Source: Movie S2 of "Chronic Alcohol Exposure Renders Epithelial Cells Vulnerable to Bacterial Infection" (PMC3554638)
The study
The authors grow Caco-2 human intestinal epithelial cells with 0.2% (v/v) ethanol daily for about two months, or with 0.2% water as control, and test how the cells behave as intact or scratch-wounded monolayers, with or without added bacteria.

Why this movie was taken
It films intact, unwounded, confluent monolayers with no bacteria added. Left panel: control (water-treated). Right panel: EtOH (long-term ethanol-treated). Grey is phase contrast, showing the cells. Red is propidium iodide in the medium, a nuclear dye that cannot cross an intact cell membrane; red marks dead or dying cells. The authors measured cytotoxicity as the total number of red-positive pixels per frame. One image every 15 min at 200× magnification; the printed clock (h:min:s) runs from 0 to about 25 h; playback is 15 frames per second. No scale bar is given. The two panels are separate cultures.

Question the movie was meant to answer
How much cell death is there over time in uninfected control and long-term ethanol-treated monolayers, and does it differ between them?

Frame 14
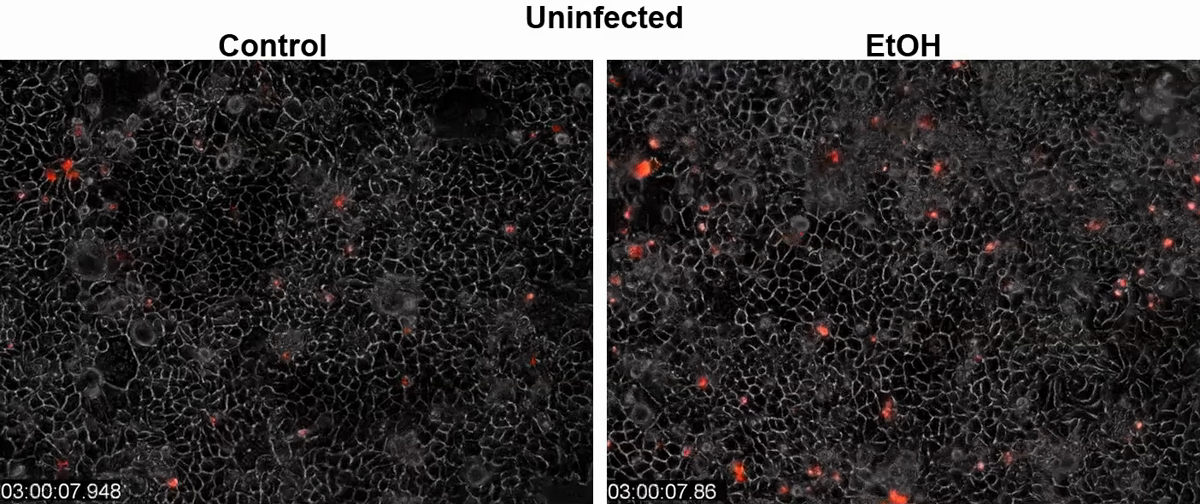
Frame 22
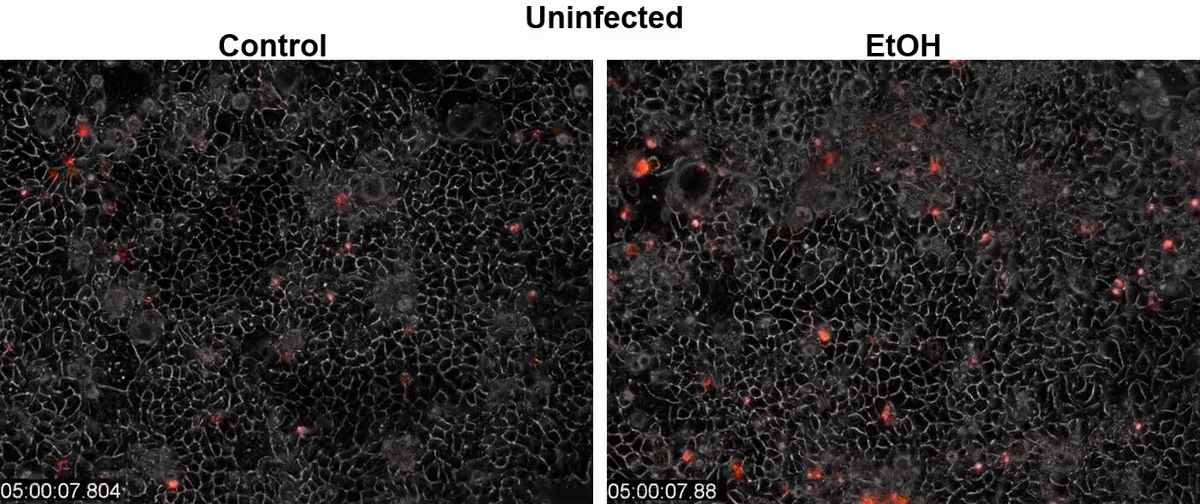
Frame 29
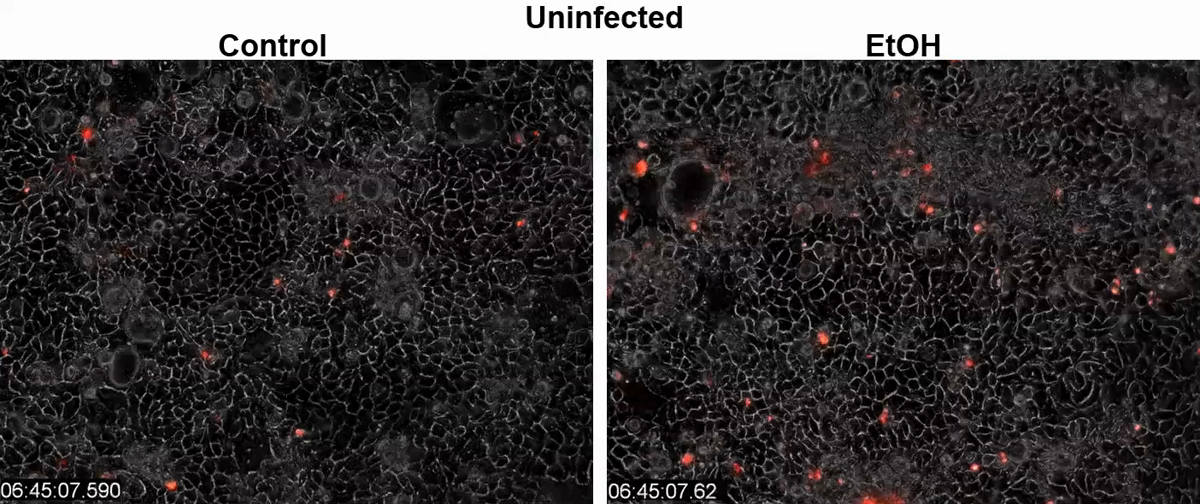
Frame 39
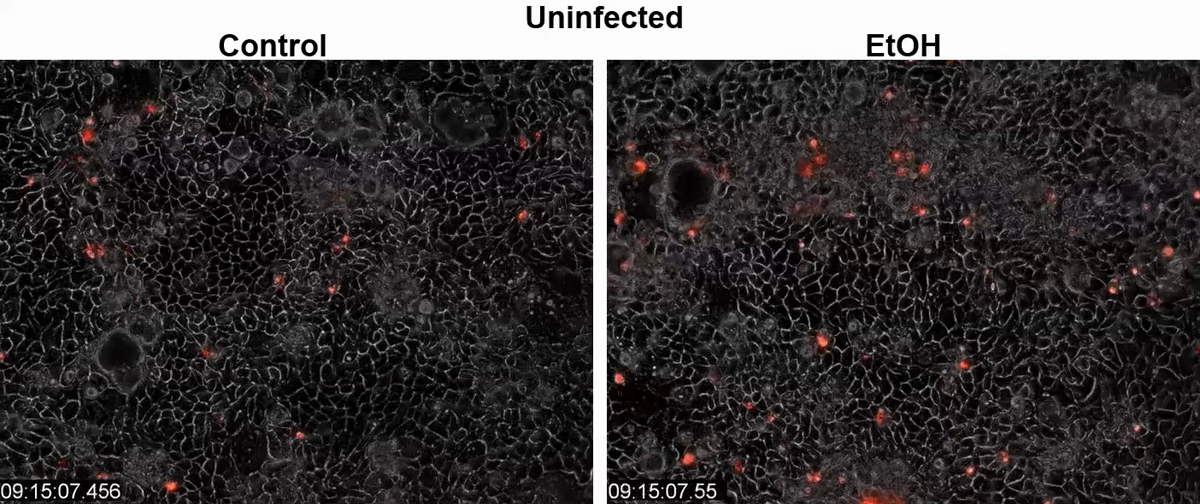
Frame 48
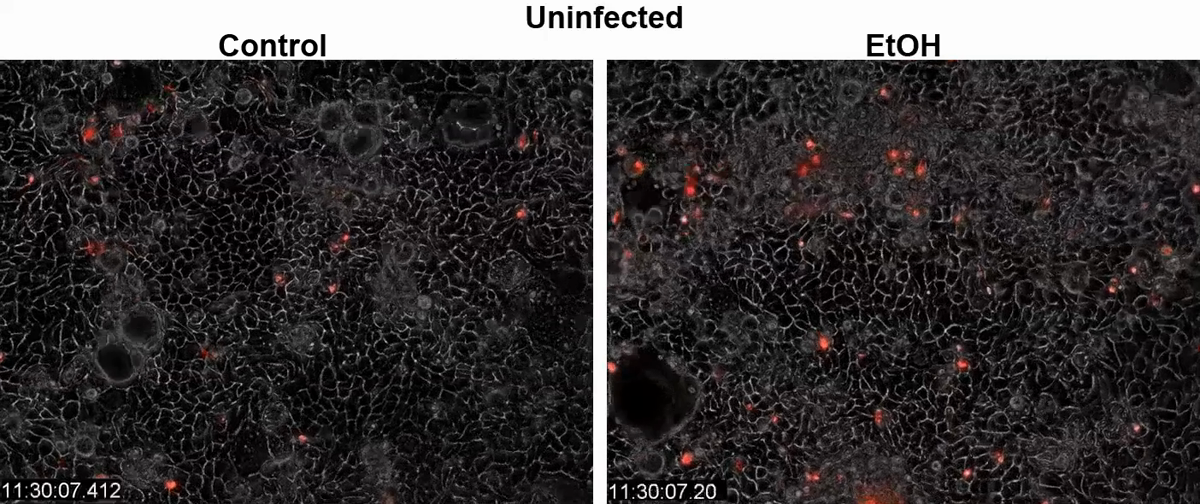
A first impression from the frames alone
The brightest late stain seems to sit where a compact stain dispersed in the first hours. Seen: in frames 1-3 a small compact stain lies beside a round grey body. By frames 6-9 it is a diffuse smear under that body. In frames 21-26 the smear overlaps the body, and weak haze stays at about this place through frames 35-76. It intensifies in frames 78-87 and is a bright compact spot in frames 93-102. The notes treat the early dispersal and the late brightening as separate events. Inference: one site may run compact to diffuse to compact over 25 h, as if a corpse or cell mass left focus and returned or slowly gathered more dead cells. The roughly tripled signal argues against refocus alone. If the sites are the same, much of the ethanol culture's renewed stain starts from one old death site, either as a seed for neighbouring death or as a trapped corpse.

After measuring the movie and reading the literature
Late dead-cell patch near a faded stain
In one ethanol-treated gut-cell culture a bright patch of dead cells appears late, about two cell widths from where an early stain faded, but that closeness is not unusual for the field and the movie cannot show that the two are the same site.

The question is whether the brightest late patch of dead cells in the ethanol culture is an old death site lighting up again. The decisive tests, dating each death and seeing depth, cannot be run on this compressed overlay, and the tests that could be run do not support the link. It is one site in one culture.

The two events are real. A compact stain beside a round grey body fades and spreads over six hours, losing about two thirds of its total and nearly nine tenths of its peak by frame 24. The body slides over it and the last red arcs into the body's outline. From about frame 79 (19 h) a patch nearby brightens to the end, fourfold in a fixed box, while the isolated stain and right-hand group do not rise. It ends about eleven times stronger than the early stain, so a corpse merely returning to focus is a poor account, although another stain did dip and recover without net gain.

The connection is weak. The 'haze' between them is composite: at frame 25 there are two lobes, one on the body and one about two cell widths to its right. A two-peak fit makes the right lobe the ancestor of the late spot. Against that, the fit jumps at frame 32, and two backward trackers lead to the body's right rim instead. Tracking across frames 16-25 is unreliable because the codec froze motion and then jumped. Identity is unresolved.

Nearness proves little. After drift the late spot is 23 px, about two cell widths, from the nearest early stain, and 37% of the field lies within 30 px of one. Dispersed early stains re-reddened in 4 of 18 cases in the ethanol panel against 65 of 515 random points (p = 0.27), and in 4 of 17 in the control. Late peaks do sit near early ones more often than area predicts at 30 px (17 of 23), but that count includes stains that simply persisted. No verified repeat was found in three infected movies.

The larger claim fails: this spot is 21% of field red at the end, and field red has not risen.

The paper pictures the late spot in Figure 1D without comment. Neighbour-to-neighbour death is shown elsewhere for ferroptosis; no mode of death is shown here. The best reading, inferred, is ordinary fresh death in a crowded, layered area near an older stain. Raw images with z-stacks and a death reporter would decide it.

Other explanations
1. Old corpse or debris carried with the round body and trapped there, later taking up more dye or gathering more dead cells: about 20%. For: last red arcs into the body in f17-24; late spot tracks back to the body's rim. Against: the early stain is nearly gone by f24, and a second lobe is present.

2. Early death triggered the later one (seed): about 8%. For: rough proximity only. Against: return at dispersed sites is not significantly above random in EtOH (4/18 vs 65/515, p=0.27) and is as common in Control (4/17); pooled p=0.054. Drift-corrected late EtOH peaks are within 15/20/30 px of an early site in 5/6/17 of 23, against 2.7/4.6/8.6 expected by area; the 30 px excess shows clustering, but it includes stains that simply persist.

3. Same corpse leaves focus and returns unchanged: about 7%. Against: about 11x the first total and no similar rise nearby. For: a persistent isolated stain at (823,331) also fell and recovered in a fixed box, 12,485 -> 4608 (f49) -> 10,644, so dips and recoveries from drift, focus or codec do occur, though without net gain.

4. Compression artefact making the whole event: about 5%. Against: gradual rise within one codec block, and the spot is in Figure 1D at 25 h. Codec error does explain part of the smear's shape and the jumps.

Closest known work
Nearest opened: PMC11947162 (passages): single light-triggered ferroptotic cells kill touching neighbours, dependent on alpha-catenin contacts. Same: death beside earlier death. Different: there the first death is induced and its causal role tested; here neither seed nor mode is shown. What would be left as new is only an anecdotal site history in ethanol-treated Caco-2, n = 1.
PMC10690596 (opened by keyword, no passage matched; abstract): mechanics of epithelial domes; background only.
PMC8007748, PMC11639682 (not opened; abstracts): neighbour transfer of lipid peroxidation and long-range ferroptotic waves; no wave here.
PMC10588663 (not opened; abstract): apoptotic cells may drive neighbour death in hair follicles.
No paper was found describing a compact-diffuse-compact propidium sequence at one Caco-2 site; searches cover titles and abstracts only.

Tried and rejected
A brightest-pixel dot tracker in a check hopped to another object, so its dot-registered kymographs were discarded and redone with seeds in a check. Forward flow from f5 put the reference dot 12 px off by f102, so tracks before f25 are not trusted; after f25 the backward error on the dot is about 1 px. Template tracks of body and patch froze on compressed texture (799 and 821 from about f48), and the call-37 dot track held still while the dot moved 8 px, so that method is weak support. S6 tracks failed. The return test did not flag the site in question, so its sensitivity is limited. My first draft called the spots one cell width apart; a check gives 23-29 px, about two, and that was corrected.

Rejected as whole causes: refocus alone, gain change, codec step. Rejected claim: that this one site supplies much of the renewed ethanol stain. It is 43,219 of 205,629 (21%) of thresholded field red at f102, and field red is not higher than at f1 (237,883).

